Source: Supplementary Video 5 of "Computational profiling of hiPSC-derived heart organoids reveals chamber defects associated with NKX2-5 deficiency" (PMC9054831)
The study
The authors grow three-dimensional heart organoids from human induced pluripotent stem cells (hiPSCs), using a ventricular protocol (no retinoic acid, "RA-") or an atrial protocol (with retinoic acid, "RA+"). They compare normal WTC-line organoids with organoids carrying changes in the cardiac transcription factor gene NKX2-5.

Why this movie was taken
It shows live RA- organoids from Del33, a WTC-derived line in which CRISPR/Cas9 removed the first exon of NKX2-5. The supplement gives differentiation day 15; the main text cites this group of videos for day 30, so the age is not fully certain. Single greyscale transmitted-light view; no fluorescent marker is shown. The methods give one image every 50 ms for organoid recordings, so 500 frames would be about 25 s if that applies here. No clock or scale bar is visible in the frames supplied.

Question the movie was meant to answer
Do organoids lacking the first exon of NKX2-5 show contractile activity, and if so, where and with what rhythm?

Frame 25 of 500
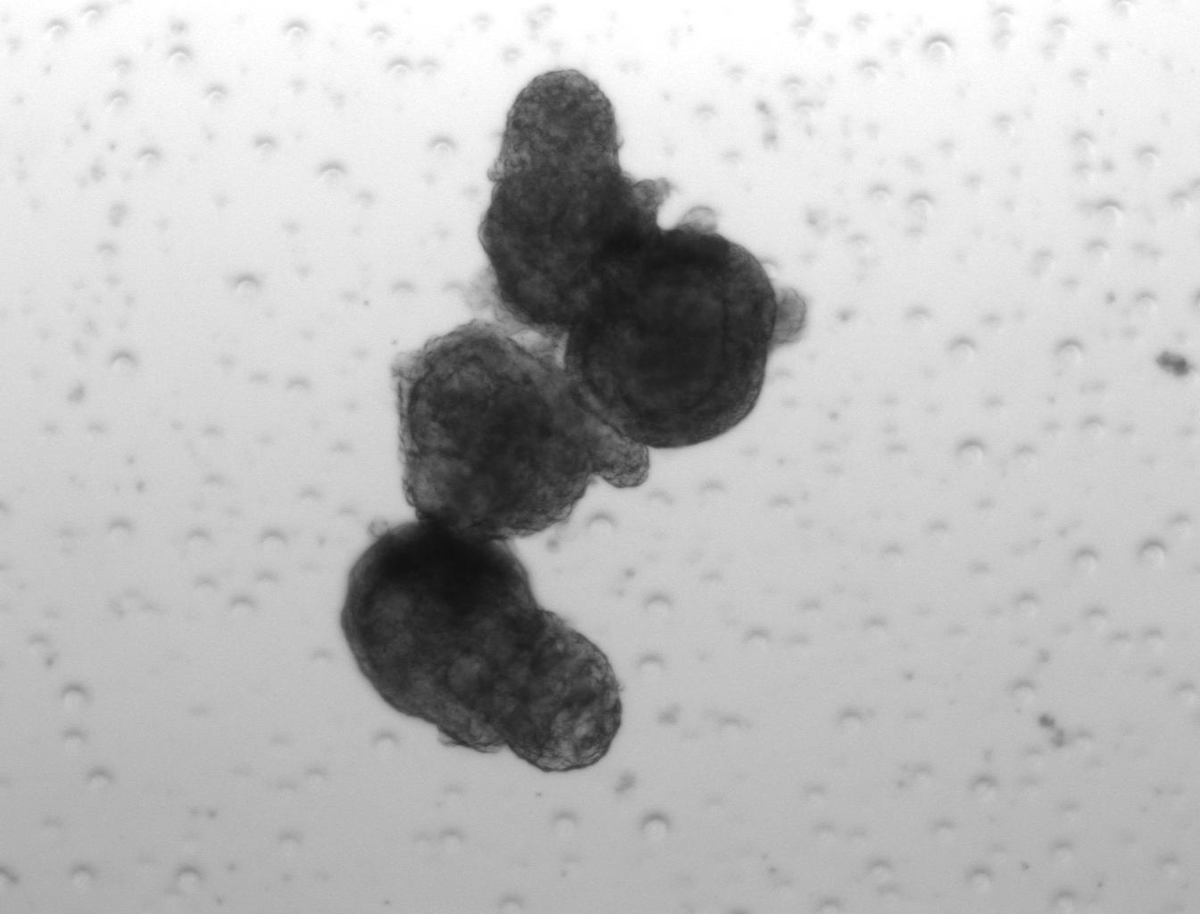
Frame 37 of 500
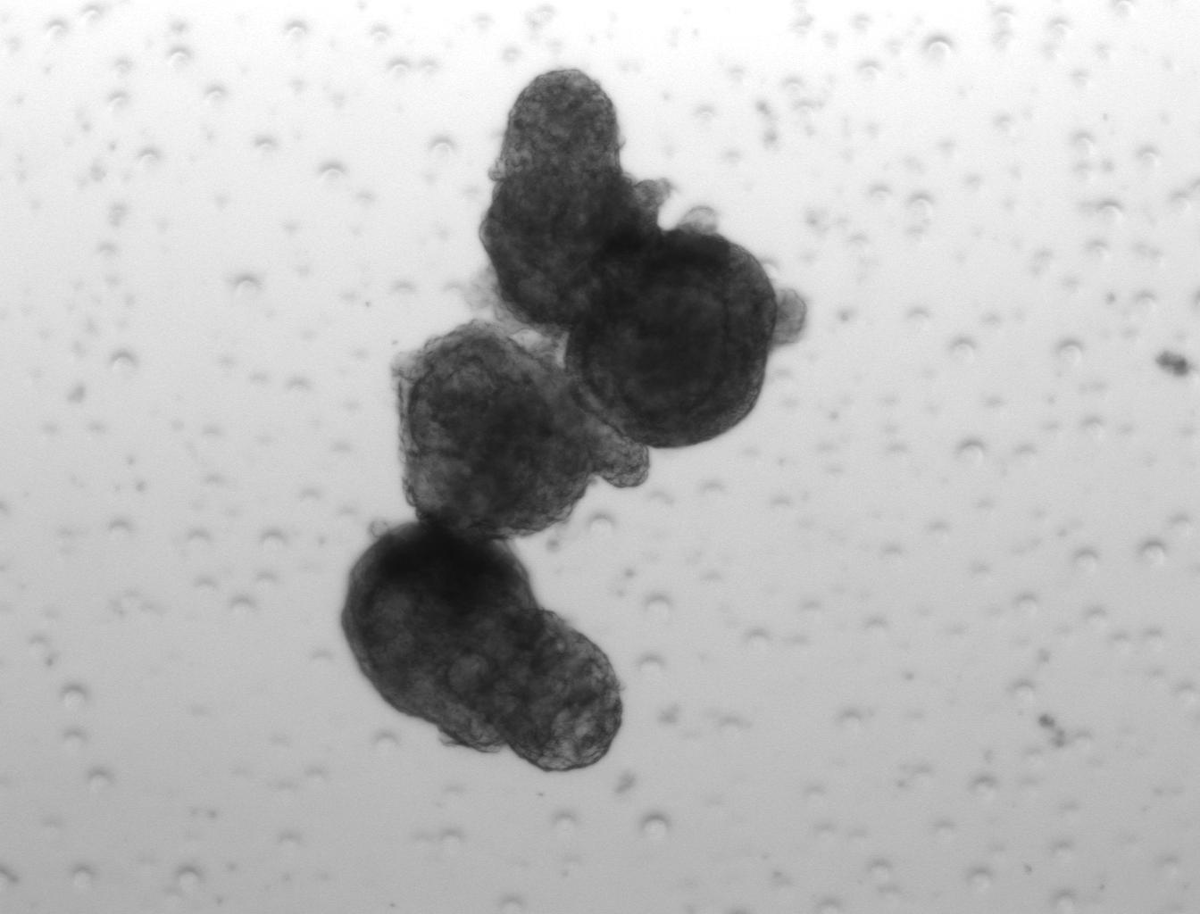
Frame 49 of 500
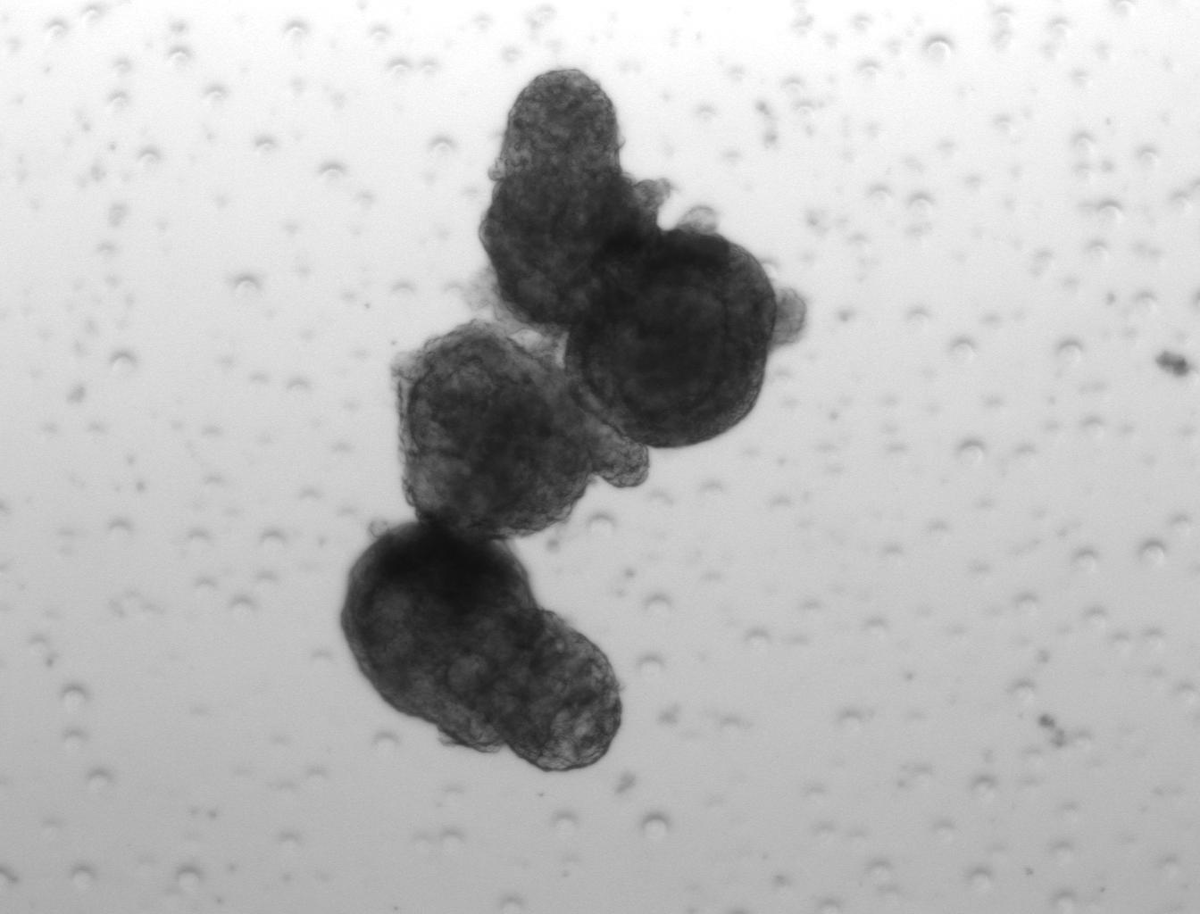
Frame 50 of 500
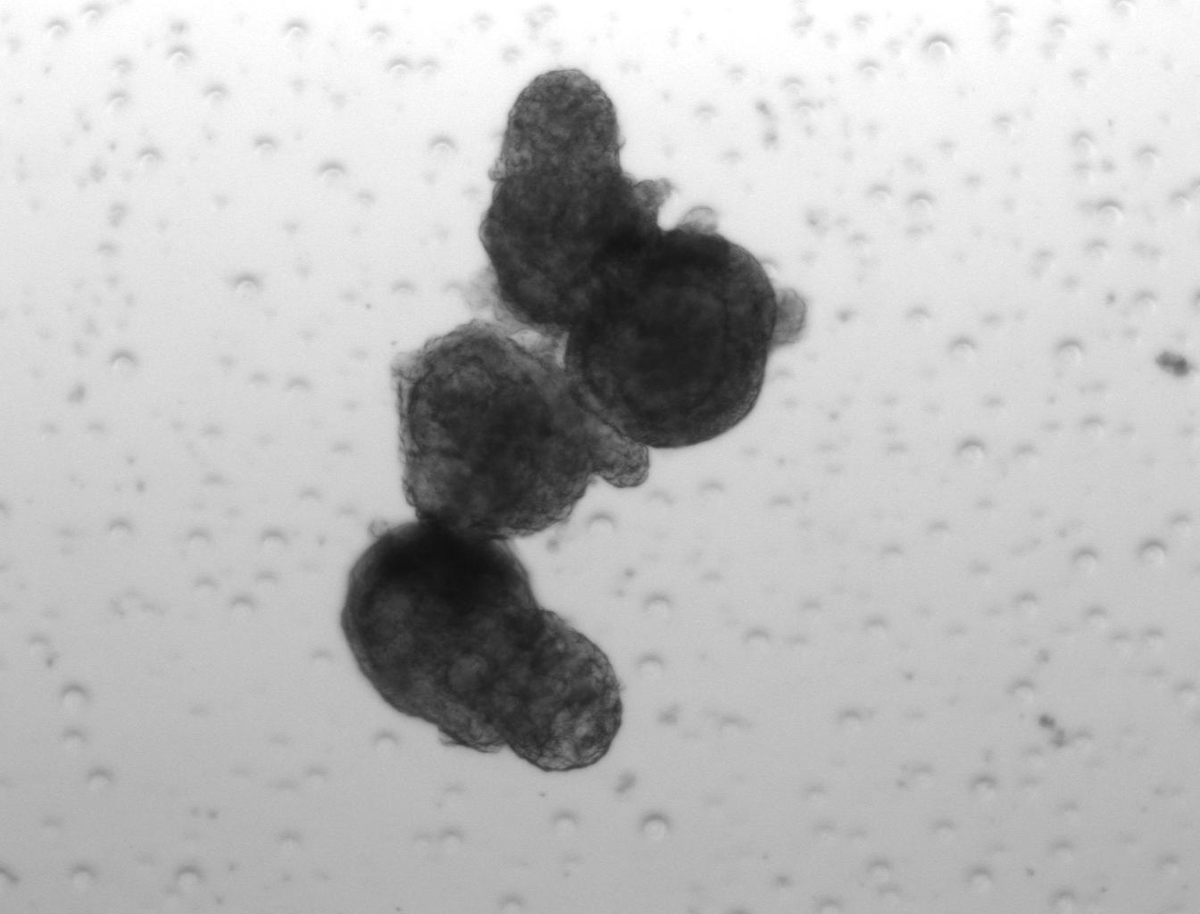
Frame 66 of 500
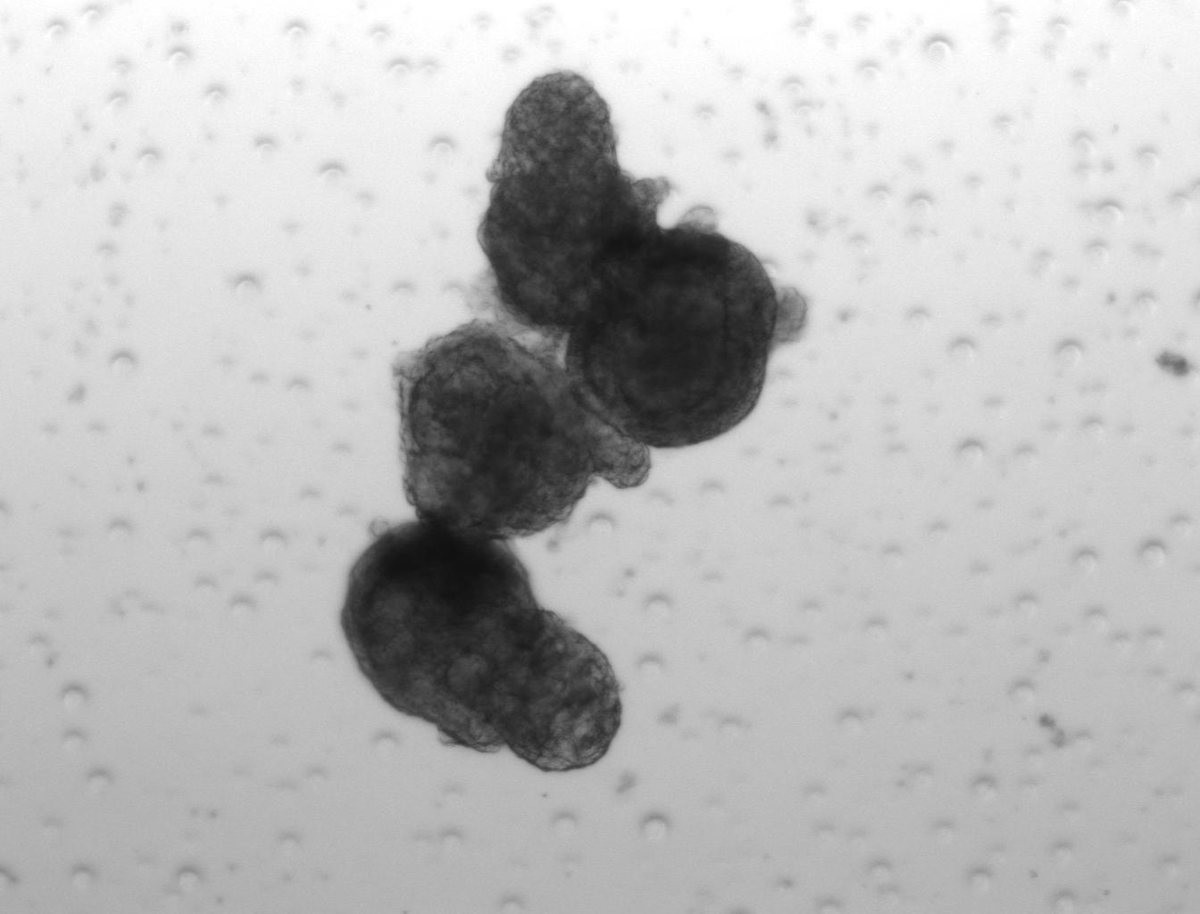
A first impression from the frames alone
The far lobe contracts once for every second twitch of the outer bud, and may share its timing irregularities. The notes give bud twitches at 38, 68, 104, 142, 184, 212, 251, 289, 326, 370, 398, 436 and 473, and far-lobe beats at 14, 83, 166, 230, 313, 395 and 460. From 68 on, the far lobe follows alternate twitches (68, 142, 212, 289, 370, 436) by 15, 24, 18, 24, 25 and 24 frames, and never follows the ones between. The intervals covary: two-twitch bud intervals are 74, 70, 77, 81, 66 and far-lobe intervals are 83, 64, 83, 82, 65. When the bud is late at 370 the far lobe is also late, and both next intervals are short. That could mean 2:1 block, entrainment, or a hidden common driver, which goes against the notes' reading of unrelated schedules. Against direct conduction: the delay is about 1.2 s at 50 ms per frame, no wave is seen crossing the middle organoid, and a near 2:1 period ratio can arise by chance over five intervals. This pairing was found after looking at many pairs.

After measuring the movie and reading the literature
One steady beat times its neighbour's irregular twitches
In one chain of touching human heart organoids lacking part of NKX2-5, a far lobe beats near every second twitch of a small bud, but the bud does not measurably set its timing; instead a steady region at the top predicts which bud twitches come early or late, and may influence the far lobe too.

What could not be shown comes first. No direct bud-to-far-lobe link is established: the decisive tests, a long recording and pacing or removing a region, cannot be run here, and the tests that could be run came out against it or too weak.

The chain contains at least five regions contracting separately: top cap, right bud, middle bud, middle-left and far lobe. The first reader's times are right: 6 of 6 scorable far-lobe beats follow an alternate bud twitch by 14.9-25.2 frames. But the periods, 36.25 and 74.47 frames, are near 2:1, so unlinked rhythms would slip only about 12 frames in the movie. The lock is unremarkable (p=0.21-0.25), interval covariation rests on five pairs (p=0.09), and bud phase does not predict far-lobe intervals (p=0.74). The lock test finds a planted lock only 38% of the time, so this is weak negative evidence. No tissue motion links the two.

The bud's irregularities have a better predictor, the steady top cap (intervals 46-50 frames). All 3 short bud intervals contain a top-cap beat 20-23 frames in; both longest contain one at 14-17; the other 7 stay at 36.7-39.2. Optimising cut points in each shuffle, 0 of 5000 do as well. The reverse direction shows nothing (p=0.65), and two non-touching organoids in Video 4 show no such effect. The middle bud follows 8 of 11 top-cap beats (p=0.004), later after shorter recovery. For the far lobe, top-cap (p=0.042) and middle-bud (p=0.0017 before correction) phase both fit, on six intervals: a lead only.

Measurements against this reading: smooth-curve prediction of the bud across halves of the movie was poor one way (R2 0.01) and moderate the other (0.47), leave-one-out R2 0.24; timing noise of 1.5 frames can weaken the grouping; an offset scan was uninformative. The pattern was found after looking, in one movie.

Seen: timing dependence. Inferred: resetting of one pacemaker region by another. Untested: electrical or mechanical route, and any role of NKX2-5; no normal touching chain was comparable.

The paper reports overall rates and percentages, not regional timing. Phase resetting of human cardiac spheroids by imposed stimuli is published (PMC12900431), as is mechanical synchronisation of spheroid pairs (PMC8313529). What remains is a spontaneous case within one chain of touching organoids.

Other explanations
1. Far lobe and bud are unrelated, 2:1 arises from near-2:1 periods: about 60% for that pair. For: lock p=0.21-0.25, eta2 p=0.74. Against: parity 6 of 6, post hoc range test p=0.034.
2. Common influence of top cap, perhaps through the middle bud, on bud and far lobe: about 30%. For: checks. Against: six far intervals.
3. Bud drives the far lobe with 2:1 block: about 5%. Against: delays 14.9-25.2 frames, no intermediate motion, no phase dependence. Not excluded, since the lock test has low power.
4. Middle-left region resets the far lobe: all 3 short far intervals contain one of its beats beyond 37 frames. Sinusoid p=0.034 but group test p=0.19, with 4 source beats.
5. Fully independent oscillators throughout: under 10%; against it, top cap to bud 0 of 5000.
6. Passive tugging mistaken for beats: under 3%; events are local and bud narrowing is similar for early and ordinary twitches.

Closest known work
Nearest: PMC12900431 (opened). Phase-response curves of hiPSC-cardiomyocyte spheroids paired with a light-driven spheroid; modulated parasystole and n:m locking including 2:1. Same: a beating human cardiac aggregate reset by phase of input. What is left as new: a spontaneous version between touching organoid regions, in one NKX2-5-deleted chain, without stimulation.
PMC8313529 (opened): pairs of hiPSC cardiac spheroids synchronise by mechanical coupling, regularly or irregularly. Differs: imposed compression.
PMC4710702 (opened): regional calcium synchronisation and its loss in hiPSC-cardiomyocyte clusters. Differs: no phase resetting in the passages read.
PMC3123623 (abstract only): two cardiomyocyte networks linked by fibroblasts.

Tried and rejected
Raw intensity traces: mixed by whole-chain motion. All-pairs 1:1, 2:1, 3:1 lock tests: bud-far unremarkable; the best, top cap to middle bud, p=0.04 before correction. Middle bud as cause of early bud twitches: p=0.68 and it precedes only one of three by 2 frames. Hidden intermediate activity: none consistent. Offset scan of the top cap: uninformative. Smooth-curve prediction in held-out halves: R2 0.01 and 0.47. Middle-left as far-lobe driver: p=0.19 in the group test. Perfectly periodic fake drivers never matched the joint top-cap fit, but those near 30, 38, 46-48 and 76 frames fit moderately (0.45-0.51).

